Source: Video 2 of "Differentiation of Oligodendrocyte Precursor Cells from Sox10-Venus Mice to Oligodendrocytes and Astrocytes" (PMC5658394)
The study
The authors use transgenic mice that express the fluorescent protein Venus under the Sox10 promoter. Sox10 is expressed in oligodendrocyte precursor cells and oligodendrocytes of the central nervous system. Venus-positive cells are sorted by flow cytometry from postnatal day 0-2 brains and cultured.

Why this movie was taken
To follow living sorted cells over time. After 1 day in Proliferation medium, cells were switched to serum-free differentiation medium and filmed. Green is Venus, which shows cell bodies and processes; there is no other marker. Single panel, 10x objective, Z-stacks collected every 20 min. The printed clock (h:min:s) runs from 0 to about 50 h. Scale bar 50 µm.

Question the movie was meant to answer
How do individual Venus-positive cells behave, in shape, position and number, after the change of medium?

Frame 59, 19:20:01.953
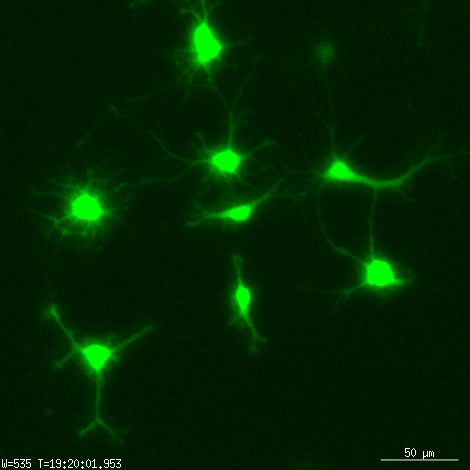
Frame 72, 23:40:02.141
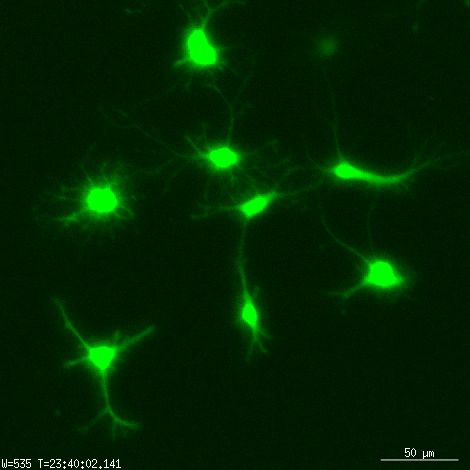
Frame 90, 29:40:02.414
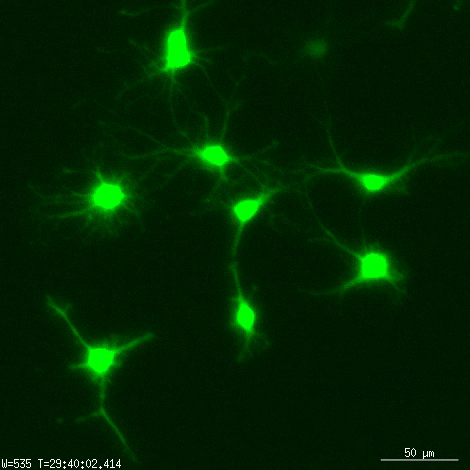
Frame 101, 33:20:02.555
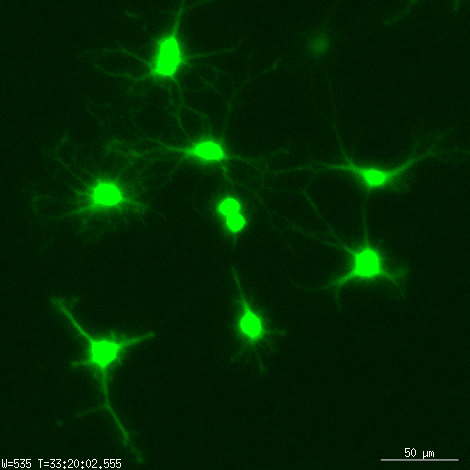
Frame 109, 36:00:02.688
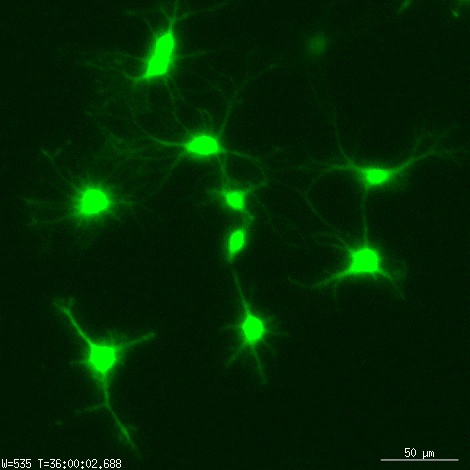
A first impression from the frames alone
A translocating soma stops at the branch point where its lasting link to a neighbour is attached. Seen: before moving, the right-hand soma sits to one side and the straight link descends from a node partway along its thick process (19:20). The link thins after about 21:20, the soma travels about 20 µm mainly at 25:40-27:40, and it then sits almost exactly where the node was. The link is strong again from about 30-31 h, now coming directly from the soma. The earlier notes report the move and the link separately but not that they coincide in place. Inference: a branch node or adhesion could be a docking site for the soma, or a Y-shaped fork may simply be a mechanical stop. The refilled link could reflect cytoplasm arriving with the soma.

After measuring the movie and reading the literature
Cell body moves past a process junction, slows
In one oligodendrocyte-lineage cell the body slid about 20 µm along its own thick process, passed the line of a thin strand to a neighbour while moving fastest, and then slowed sharply, but this single event cannot show that the strand's root stopped it.

What cannot be settled comes first. To show that a branch point stops a cell body one needs a fixed landmark, several cells, and a cell whose branch has been cut. This movie offers one event, no cut, and no landmark that is certainly still.

What is seen, in one of one cell: the right-hand body sits about 20 µm from the strand that ties its thick process to a neighbour. It moves slowly until about 24 h, races at 25-28 h, then slows. Peak two-hour speeds are 4.5-5.7 µm/h in four ways of correcting stage motion; a fifth, based on a dim blob, agrees. The strand dims to about a third at 21-26 h and is strong again at 33-40 h. A second thin process of the same neighbour does not dim, so focus and bleaching are unlikely causes.

The distance between body and strand needs no drift correction. The body's centre crosses the strand's line at 26.7 h, in its fastest phase, and then stays 6.5-9 µm beyond it to the end. Since the bright body is about 20 µm long, the strand leaves from beneath it. So the first reader's picture is roughly right, but "almost exactly" is too strong.

Whether the body stops is unclear. Against the common motion it is 11-15 µm past the old strand position by 40 h, and against the neighbour 20-22 µm. Against the lower-left cell it is nearly still at 30-34 h, within 4 µm of the old line. Against the dim blob it is also nearly still then, but 7-10 µm past. My first reading, that it does not stop, did not survive this check. The steady distance between body and strand could mean that the body is held there, or only that the strand is rooted on it.

I favour an ordinary explanation. The process ahead brightens for hours before the fast phase, and the body then moves into the brightened length. Swelling followed by a jump of the body is published for oligodendrocyte precursors, including Sox10-Venus cells. That the same mechanism acts here, and that the end of the filled length causes the slowing, are inferences. A stop at random would fall within 5 µm of the node about one time in four.

Refilling is also open: strand brightness rises, falls again with the body already there, and recovers later.

Nothing repeats it. The other movie has no such event. Another cell here approaches a fork but stays 31-41 µm away. The paper's text, Figs 3 and 5 and supplement do not report the movement.

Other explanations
1. The node or its adhesion arrests the soma: lasting docking (about 12%). For: near-stop at 30-34 h in the lower-left and blob references, constant soma-link offset afterwards. Against: crossed at peak speed; centre ends 6.5-9 µm beyond; in the common and neighbour references the soma goes on 11-22 µm past the old line by 40 h. The missing test is cutting the branch.

2. Transient drag or a pause at the Y-junction (about 15%). For: speed falls within about 2-4 h of the crossing in all references. Against: the same slowing is expected from the end of the filled segment; not separable here.

3. The whole effect is drift, focus or bleaching (about 3%). Against: the soma-link offset is drift-free and the curved process does not dim. Drift does limit any statement about stopping.

4. Link refilled by cytoplasm arriving with the soma: cannot tell (a side claim, not in the shares above). For: strong at 33-40 h with the soma adjacent. Against a simple form: contrast rises to 49 at 26.7 h, falls to 27 at 29.3 h with the soma already there, and recovers from about 31 h. Both cells are green, so the owner of the strand is unknown.

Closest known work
Nearest: PMC13542502 (opened, passages). Sox10-Venus bipolar-like OPCs move in a saltatory way: leading process extends, a proximal swelling forms, the soma translocates. Same: reporter and order of events. Differs: V-SVZ explants with neuroblasts; no side-branch stop in the passages read. Left as new: only the closeness of one soma's slowing to one link root, cause untested.

PMC3648797 (opened, passages): cultured OPCs alternate rest and movement (mean 10 µm/h) and swell at the soma front first. Differs: faster; no branch node.

PMC3522601 (opened, passages): Schwann cell nuclei move along an adhered process from end to end. Differs: cell type; no lasting link.

PMC11790904 (opened, passages): process tension triggers somal translocation in neurons. Differs: neurons; no node.

PMC7642122 (opened, passages): branching and nucleokinesis in cortical interneurons. Differs: cell type; no neighbour link in the passages read.

PMC1481529 (opened, passages): O-2A clone time-lapse for division modelling; not about soma position.

Not opened: PMC11412908, PMC3356577.

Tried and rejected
My earlier statement that the soma does not stop was withdrawn: it holds for the common and neighbour references, not for the lower-left cell or the blob. My by-eye "about 20 µm from the fork" for the central cell was wrong; measured 31-41 µm. Phase-correlation drift disagreed with soma-based drift and was dropped. The blob shares the stage jitter (correlation 0.57-0.77) but elongates late, so it is not a proven fixed point. The root trace often ended short of the process. The link/curved-process rank correlation returned NaN. Automatic tracks in the other movie were not used because drift correction with 3-4 cells is poor.

